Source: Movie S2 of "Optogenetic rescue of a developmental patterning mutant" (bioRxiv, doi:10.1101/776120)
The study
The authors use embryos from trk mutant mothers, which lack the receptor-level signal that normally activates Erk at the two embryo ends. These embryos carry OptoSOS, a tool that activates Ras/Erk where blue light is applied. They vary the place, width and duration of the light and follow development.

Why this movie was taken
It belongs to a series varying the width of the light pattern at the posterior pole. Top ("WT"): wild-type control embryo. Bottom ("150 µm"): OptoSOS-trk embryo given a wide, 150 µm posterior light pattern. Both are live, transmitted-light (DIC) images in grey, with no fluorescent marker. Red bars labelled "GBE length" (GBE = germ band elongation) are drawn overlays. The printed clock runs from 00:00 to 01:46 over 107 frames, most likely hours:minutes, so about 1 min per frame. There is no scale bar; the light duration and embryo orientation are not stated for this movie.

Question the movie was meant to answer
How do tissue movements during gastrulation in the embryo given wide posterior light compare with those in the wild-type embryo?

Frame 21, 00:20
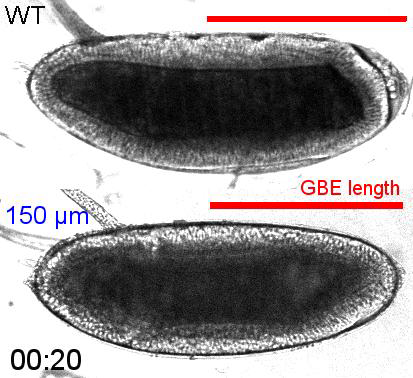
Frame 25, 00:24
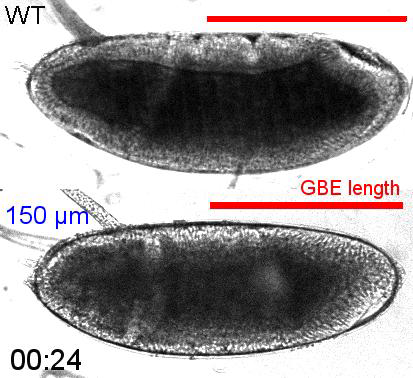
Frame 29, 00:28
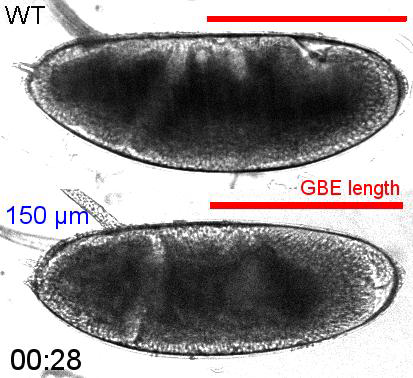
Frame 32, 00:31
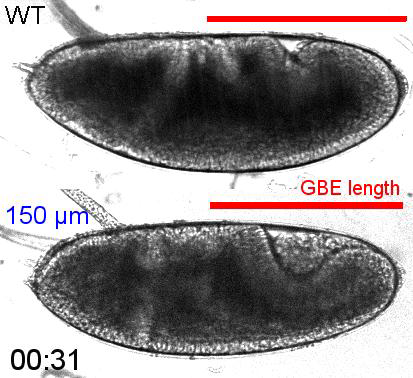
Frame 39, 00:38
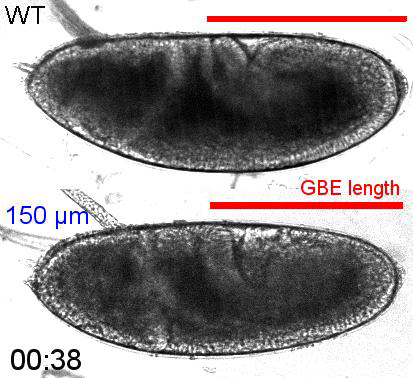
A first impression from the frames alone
The cephalic furrow reverses its slant. Seen: at frames 28-29 the ventral end of the pale furrow band lies slightly nearer the head than its dorsal end. By about frames 39-46 the sharp ventral fold lies clearly behind the dorsal end. The wild-type furrow keeps its ventral end toward the head. Inference: dorsal tissue may be pushed headward by the large pocket while ventral tissue is drawn backward, shearing the head-trunk boundary. The ventral fold could instead be a new fold rather than the same furrow. Known: trk embryos lack the normal anterior terminal signal, and if the light is only posterior this embryo's head is not rescued, which could also alter head folding.

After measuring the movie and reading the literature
Oversized gut pocket coincides with head-trunk fold shear
In the one fly embryo filmed with a wide patch of signalling light at its rear, the fold between head and trunk tipped over within about 15 minutes as top tissue slid headward and belly tissue tailward, which none of three comparison embryos did; the cause is untested.

What cannot be tested comes first: there is one wide-light embryo, no tracked cells and no embryo lit posteriorly at normal width. The movement is measured; its cause is not.

In that embryo (1 of 1) the cephalic furrow, the fold between head and trunk, reverses its slant. At frame 25 its ventral end lies about 20 px headward of its dorsal end; at frame 46 it lies 25-29 px tailward. Both ends contribute: ventral about 32-35 px tailward, dorsal about 14 px headward. The eggshell drifts at most 0.2 px and the one focus jump is in the wild-type panel. None of three comparison embryos does this: wild type stays slanted by 50-59 px, and the dark and both-ends-lit OptoSOS-trk embryos of Movie S1 keep the ventral end headward, though these are single embryos sampled every 5 min.

The ventral fold is probably the original furrow. Its ridge is unbroken to frame 46 at two depths, and tissue just ahead travels with it. A second streak near frames 34-36 leaves some doubt.

Head tissue takes part, which the first reader did not note. By frame 43 dorsal head tissue has moved a median 10 px headward and ventral 13 px tailward, in all 36 tracking settings; wild-type tissue moves oppositely. Both sides then return. The dorsal return has no wild-type counterpart, but wild-type ventral tissue also slides headward late, so only part of the ventral return could be recoil.

The large pocket forms at frames 29-31 and the ventral fold starts moving at frame 31. Posterior endoderm is known to stretch the germ band (PMC4636290), so I infer that an enlarged pocket, together with extension, drags the furrow and head. The dark embryo makes loss of anterior signal alone unlikely, but a weakened head combined with a pull of any size remains possible, as the light here is posterior only. This furrow also began less slanted than wild type's.

The source text and legends I read report pocket size and extension, not the furrow, and Fig. 5 draws it as normal. Fig. S4A could not be displayed. Recent work removes the furrow and studies the consequences. What is left as new is one embryo in which a formed furrow and the head surface are displaced when the posterior pocket is enlarged: a case of known mechanical coupling that needs repeats.

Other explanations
1. Weak, unrescued head plus posterior pull, with pocket size not decisive: about 18%. Not excluded; needs a normal-width posterior-only embryo, which is not available.
2. Unrescued head alone: about 5%. Against: 0 of 1 dark OptoSOS-trk embryo reverses (ventral 147-159, dorsal 195-244 for frames 67-79; noisy peak picking, single embryo). It has no posterior invagination either.
3. New ventral fold replaces the furrow: about 10%. For: an extra streak behind the fold near frames 34-36. Against: unbroken ridge and tissue just ahead of the fold moving with it (+28.7 px).
4. Partial roll about the long axis: about 5%. Against: pocket stays dorsal; a small roll cannot be excluded in one DIC plane.
5. Drift, focus or splice: under 2%.

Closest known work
Nearest: PMC4636290 (opened, passages), Lye et al. 2015: posterior endoderm invagination stretches the germ band, strongest posteriorly, tested by loss in fog and tsl. Same: presumed pulling source. Left as new: an enlarged pocket, and movement of the furrow and head surface beyond the germ band.
PMC12527943 (opened, passages): furrow is a sink between head and trunk flows; without it flow is uninterrupted and the midline can rotate. Differs: furrow removed, normal pocket.
PMC12527948 (opened, passages): furrow counteracts compression; blocking extension does not prevent it. Differs: no enlarged pocket or slant reversal in passages read.
PMC5843464 (opened, passages): extension flow with anterior and posterior vortices, including bcd nos tsl. Differs: no enlarged endoderm.
PMC13060839 (search abstract only, not opened): external stress on posterior germ band.

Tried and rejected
Against or weakening the reading: wild-type ventral head tissue also slides headward late, so ventral return is not all recoil; fold depths disagree after frame 46; a second streak at frames 34-36; starting slant is already small. My first ventral strip followed the wrong contour and was discarded (corrected). Trunk velocities hit the 5 px search limit and were not used. Single-patch correlations fell to 0.30, so tracks were repeated over 36 settings with a forward-backward check. Movie S1 peaks were noisy and used only for which end lies headward, with the images. Fig. S4A could not be displayed.

